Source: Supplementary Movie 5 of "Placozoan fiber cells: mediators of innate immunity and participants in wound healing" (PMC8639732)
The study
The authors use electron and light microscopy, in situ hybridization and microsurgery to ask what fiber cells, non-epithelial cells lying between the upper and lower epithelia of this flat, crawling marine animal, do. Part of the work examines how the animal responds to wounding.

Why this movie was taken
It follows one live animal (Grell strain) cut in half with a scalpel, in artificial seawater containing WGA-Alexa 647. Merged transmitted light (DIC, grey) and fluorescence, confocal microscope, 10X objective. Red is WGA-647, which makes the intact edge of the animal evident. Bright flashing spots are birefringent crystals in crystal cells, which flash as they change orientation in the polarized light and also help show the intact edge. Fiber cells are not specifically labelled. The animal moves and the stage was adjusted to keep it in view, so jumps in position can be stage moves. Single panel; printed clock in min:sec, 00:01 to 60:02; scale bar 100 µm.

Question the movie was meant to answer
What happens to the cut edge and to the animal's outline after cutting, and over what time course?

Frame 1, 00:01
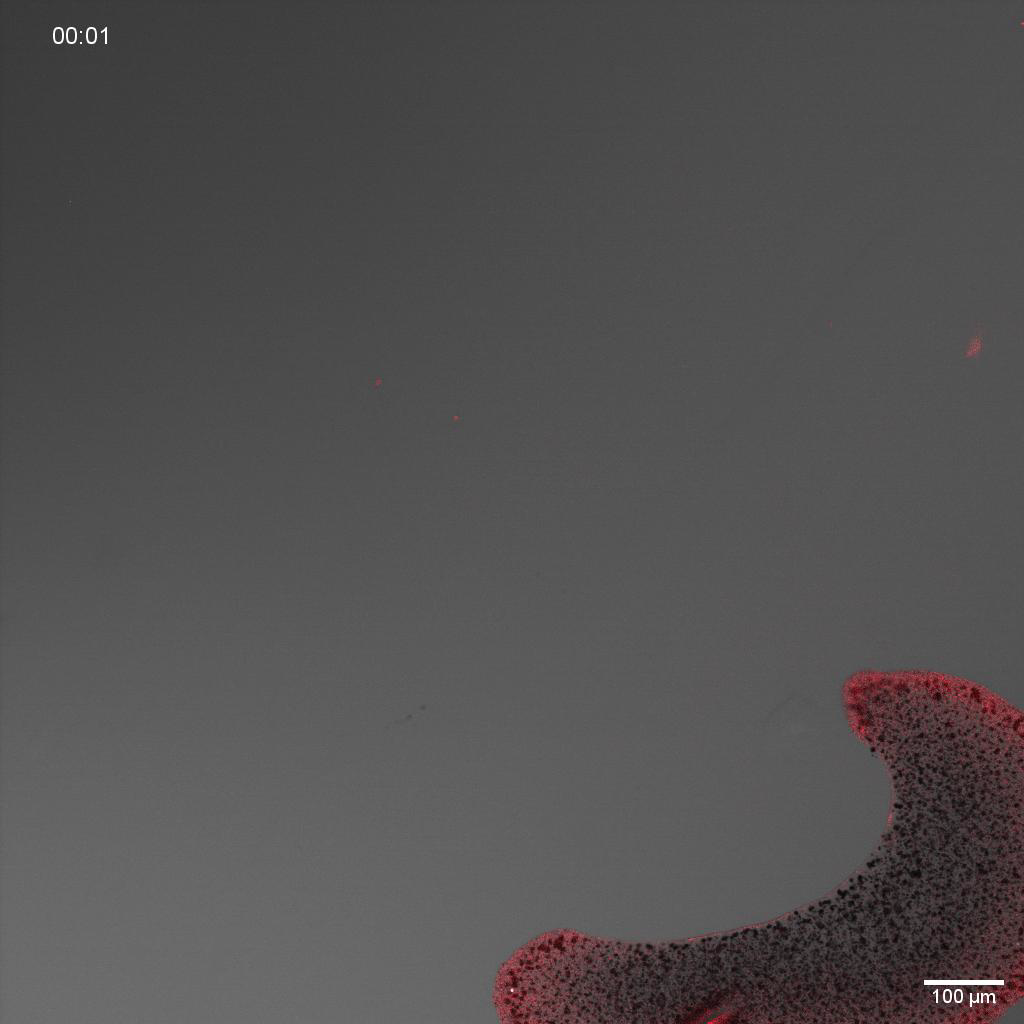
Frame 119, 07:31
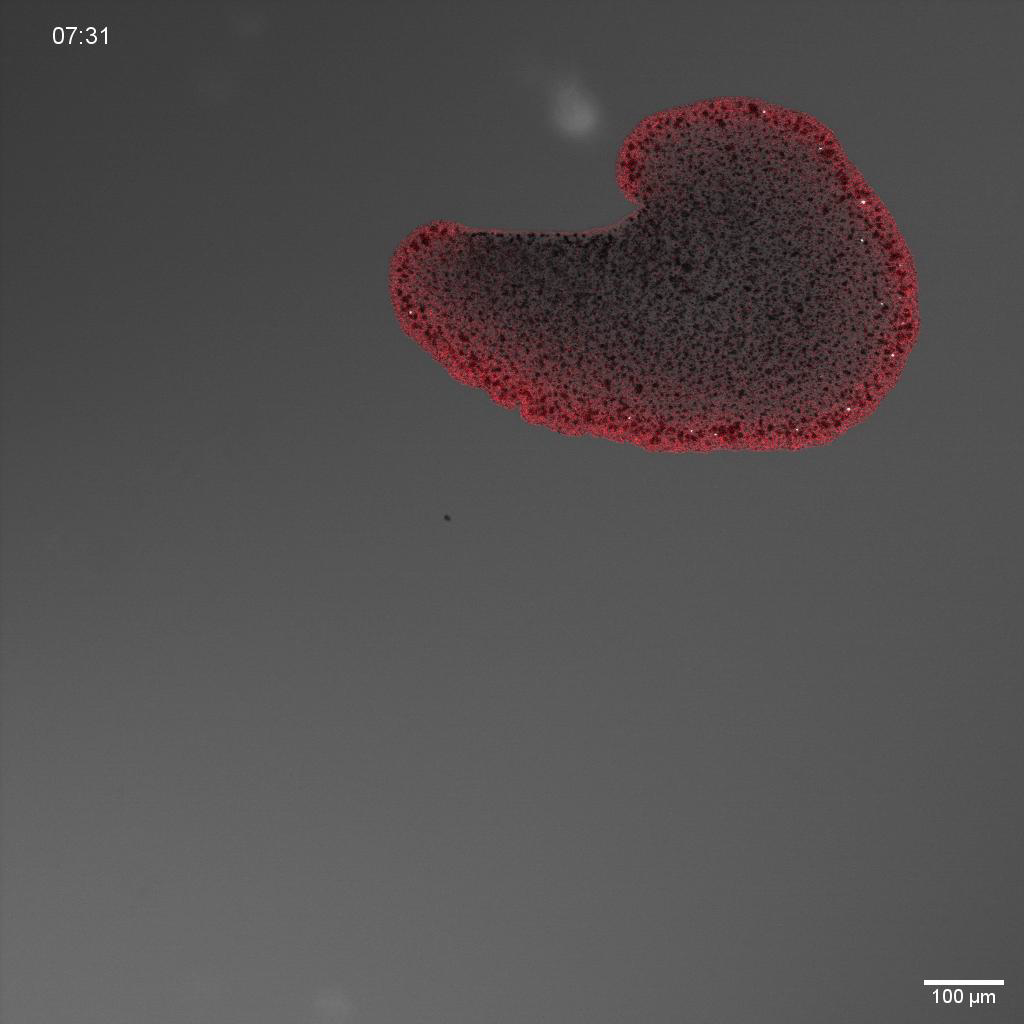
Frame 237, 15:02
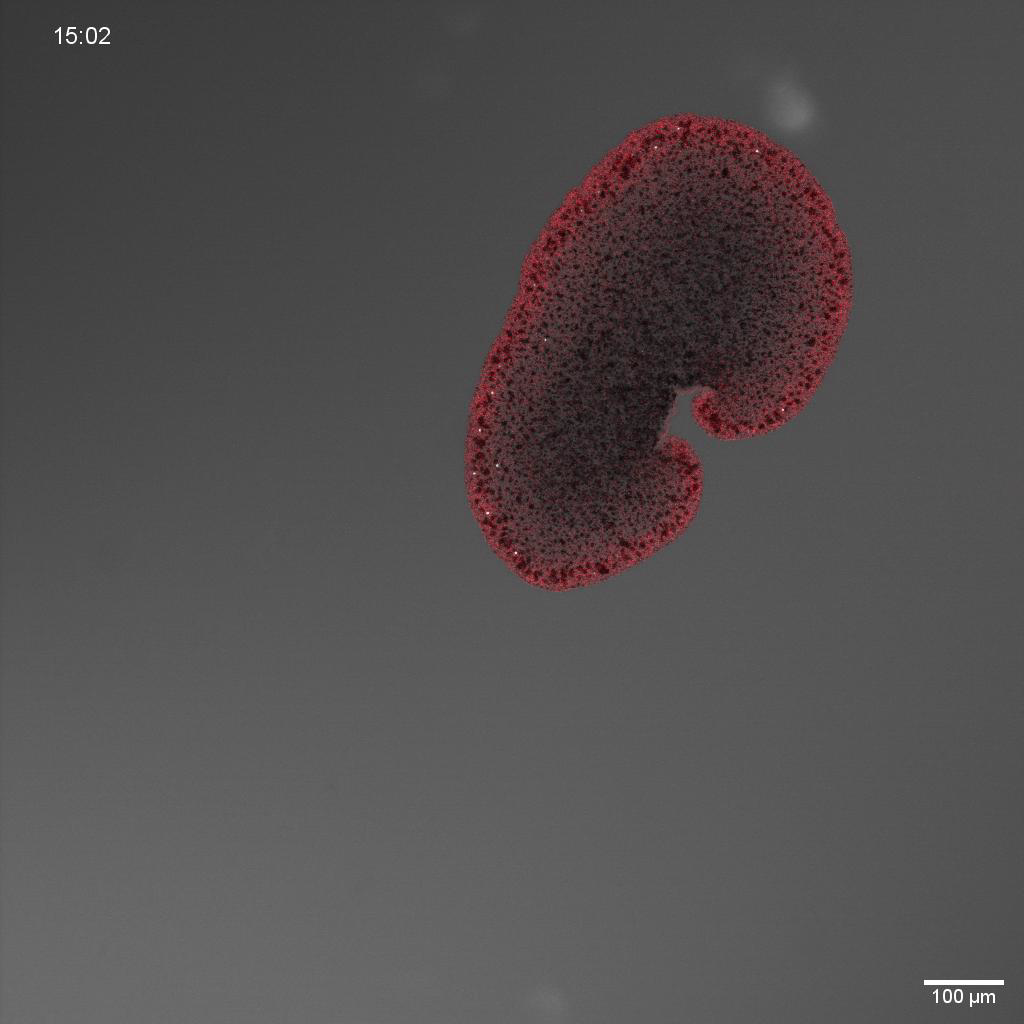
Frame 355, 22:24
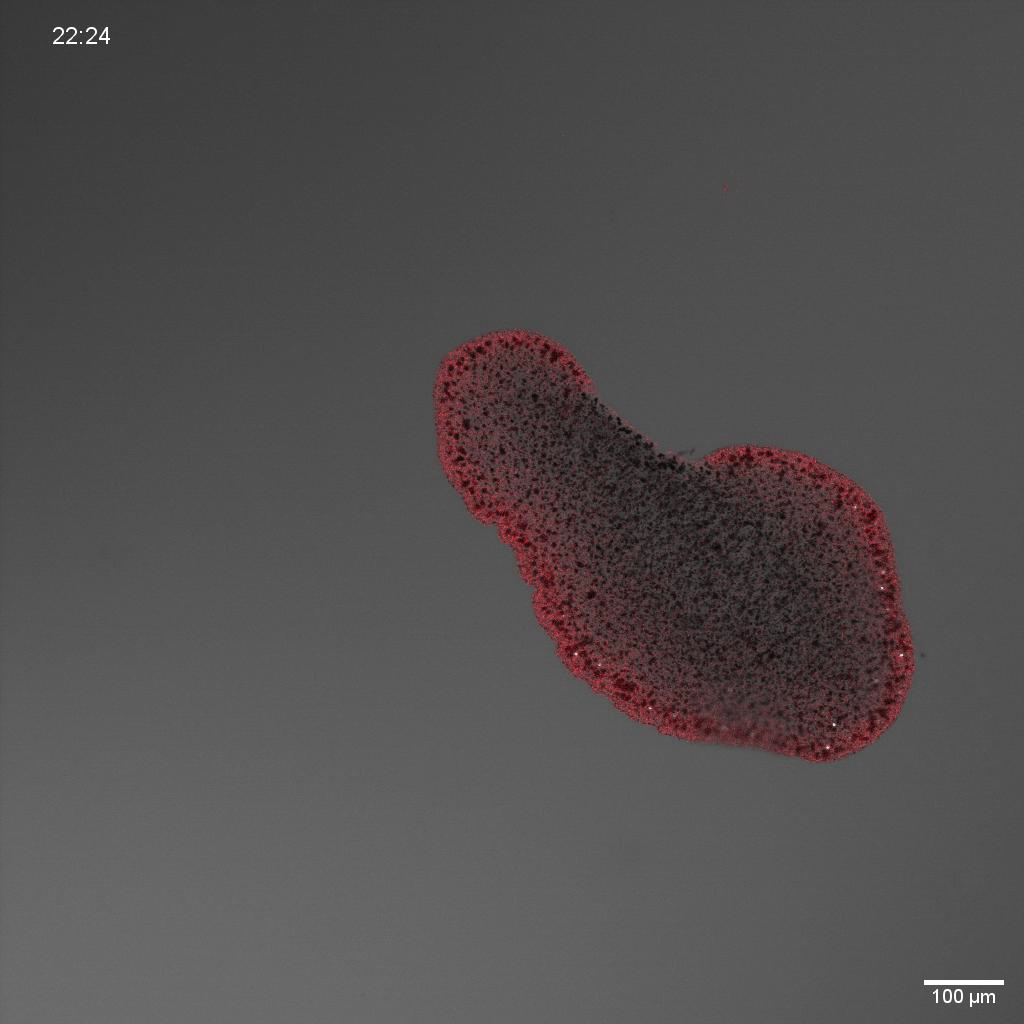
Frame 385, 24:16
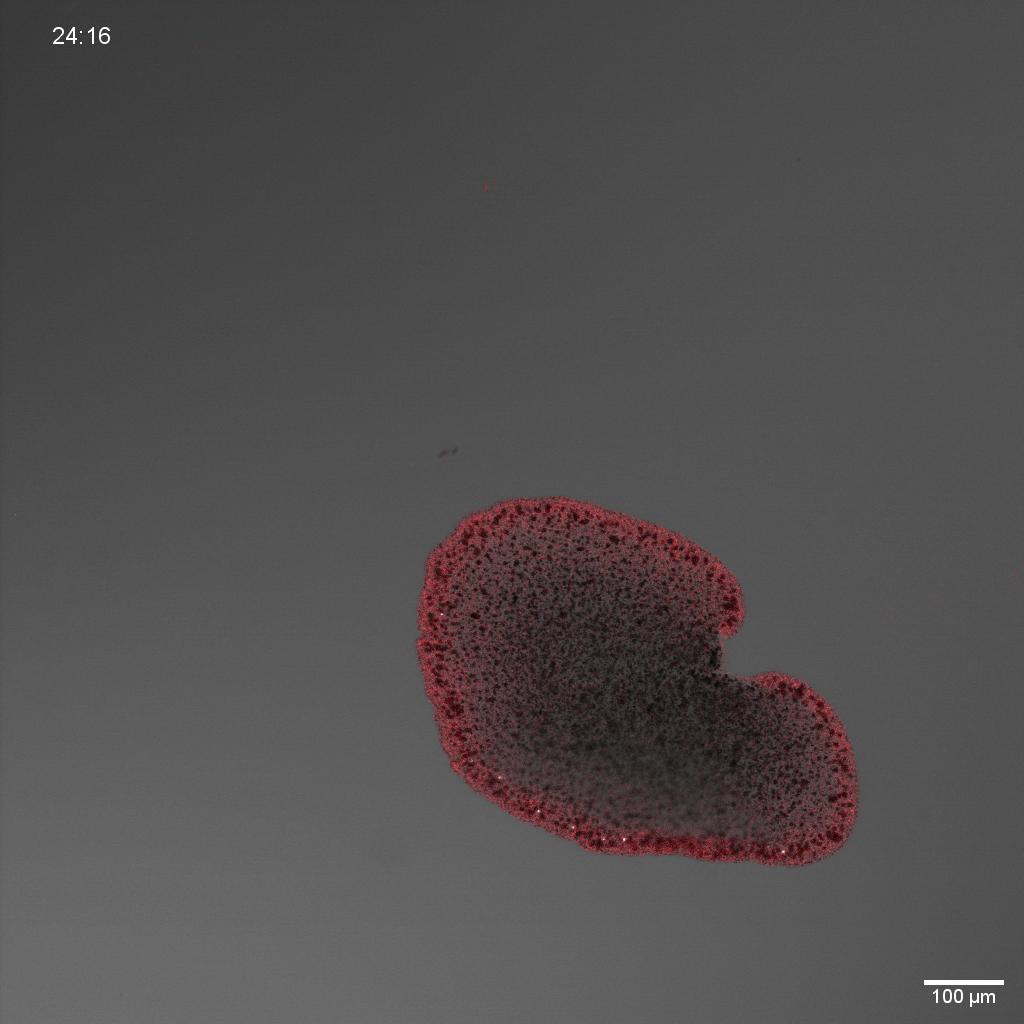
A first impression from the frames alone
The cut margin behaves on two time scales: reversible within seconds, shortening lastingly over tens of minutes. Seen: the margin in stretched or open postures falls from about 800 µm at 00:24 to 210–230 µm at 17:45, 150–170 µm at 22:24, 80–100 µm near 25:30–26:00 and about 10–20 µm at 58:03. It also roughly halves between 22:24 and 22:47, and re-extends to about 70 µm at 48:12. Inference: a fast elastic or contractile element may work with a slow process that takes up slack, so each fold could be a chance to lock in a shorter length. A continuous purse string with passive stretch superimposed is the simpler alternative. Epithelial and fiber cells are unlabelled, so the source of force is open.

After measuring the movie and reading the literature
Cut edge reopens within seconds while slowly shrinking
In one Trichoplax cut in half, the visible cut edge lengthens and shortens up to about threefold within a minute while shrinking over an hour, as the authors' own graph already shows, and this movie cannot tell whether each fold locks in some shortening.

What cannot be decided comes first: the source of force, and whether folds act as a ratchet. Nothing contractile is labelled, only one wounded animal is shown, and no other movie contains a wound.

When a Trichoplax is cut in half, the raw edge lacks the WGA-rich rim and can be followed until the lips meet. I traced it automatically and checked most of the large openings by eye. Lengths agree with the first reader: about 830 µm at 00:24, 226 at 17:45, 176 at 22:24, about 95 at 25:30, and 106 at 48:12, where the reader had 70. The final 10-20 µm is below my floor.

Fast changes are real. The margin went from 182 to 540 µm in half a minute and was back at 134-202 µm within the next minute. In 31 of 31 large frame-to-frame changes the wound changed more than the intact rim, typically 1.6-fold against 1.04-fold. Yet only 20 of the 31 had the same sign as body elongation, and 11 of 31 the same sign as the rim. Passive stretch is thus at most part of it; lips meeting, curling or active contraction may contribute.

The slow decline also survives the reader's refutation test. At matched body length the median falls from 297 µm to 150, 51 and 22 µm over the hour, with a loss of 3.3% per minute after 6.7 min (interval 2.1-4.5%, n=82 frames), similar in less-curled arcs (n=52). The rim, by contrast, stays within 1701-1770 µm after 3 min. Against this, bins are not strictly monotonic, the margin re-extended from 292 µm at 04:12 to 520 µm at 06:17 at similar elongation, and from 30 to 45 min only 4 of 104 frames gave a measurable arc.

The ratchet has no support but is not excluded. Among 7 openings picked by rule, the margin was shorter afterwards in 4, and in 3 after body-length correction, with scatter far larger than the small step a ratchet would need; one of the 7 is probably a false arc.

The main observation is already published. Fig. 6a plots wound length falling over an hour with reopening peaks, and text and movie legend say the same. The authors traced once per minute and suggested fiber-cell shortening or epithelial constriction. Fig. 7 concerns sealing and proliferation. Halved Clytia constrict cut edges by actomyosin even when pulsing is blocked. What is left as new is finer sampling and a rim comparison in one animal.

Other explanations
1. Fold-by-fold ratchet: tested, no support, not excluded. Of 7 objectively picked openings, margin was shorter afterwards in 4 of 7, and in 3 of 7 after correcting for body length (median log change 0.01, SD 0.50). One of the 7 (frame 387) is probably a false arc. The noise is much larger than the 5-10% per fold a ratchet would need, so the test lacks power. About 15%.
2. Reversible stretch and curling only, no net loss: under 10%. For: early lengths re-extended, and curling hides margin. Against: decline in less-curled arcs and at matched body length; at 47-49 min a 700-830 µm long body shows at most about 106 µm.
3. Active fast contraction of the margin: 25%, may coexist. For: shortening within 7-15 s, weak tie to body length. Against: reopening often accompanies elongation. Not separable.
4. Lips zipping together from the corners: 35% as contributor. For: paper says margins extend and fuse. Against: margin is already short in open postures. Needs cell tracking.
5. Label or bleaching artefact: under 5%. Per-frame normalisation and threshold changes leave the trend.

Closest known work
PMC8639732 (source, opened): same animal and same curve of shrinkage with reopenings. Left as new: only seconds-scale sampling, body-length matching and the rim comparison.
PMC7524552 (opened by passages): halved Clytia jellyfish constrict cut edges with a continuous actin bundle; myosin inhibition blocks it, while blocking rhythmic pulsing with menthol only slightly delays it. Same: slow constriction on a moving body. Differs: cnidarian, force identified, no reversible-length measurement.
PMC5735930 (opened by passages): Clytia epithelial wounds close by crawling or purse string. Differs: small epithelial wounds.
PMC8061695 and PMC5589913 (abstracts only): mechanical ratchets in epithelia, so the ratchet idea is general.

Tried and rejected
My first draft cited four hand-picked openings with return to baseline; their before and after frames were chosen by eye, so I replaced them with an objective rule, which gave 7 openings, a split result and a wider spread, and I withdrew the claimed 30% resolution. Red threshold 0.45 missed margins. Unfiltered arcs picked up folded rim. First full run gave no output and background jobs had to be resumed. Searches for placozoan wound mechanics found only the source paper as directly relevant; not exhaustive.

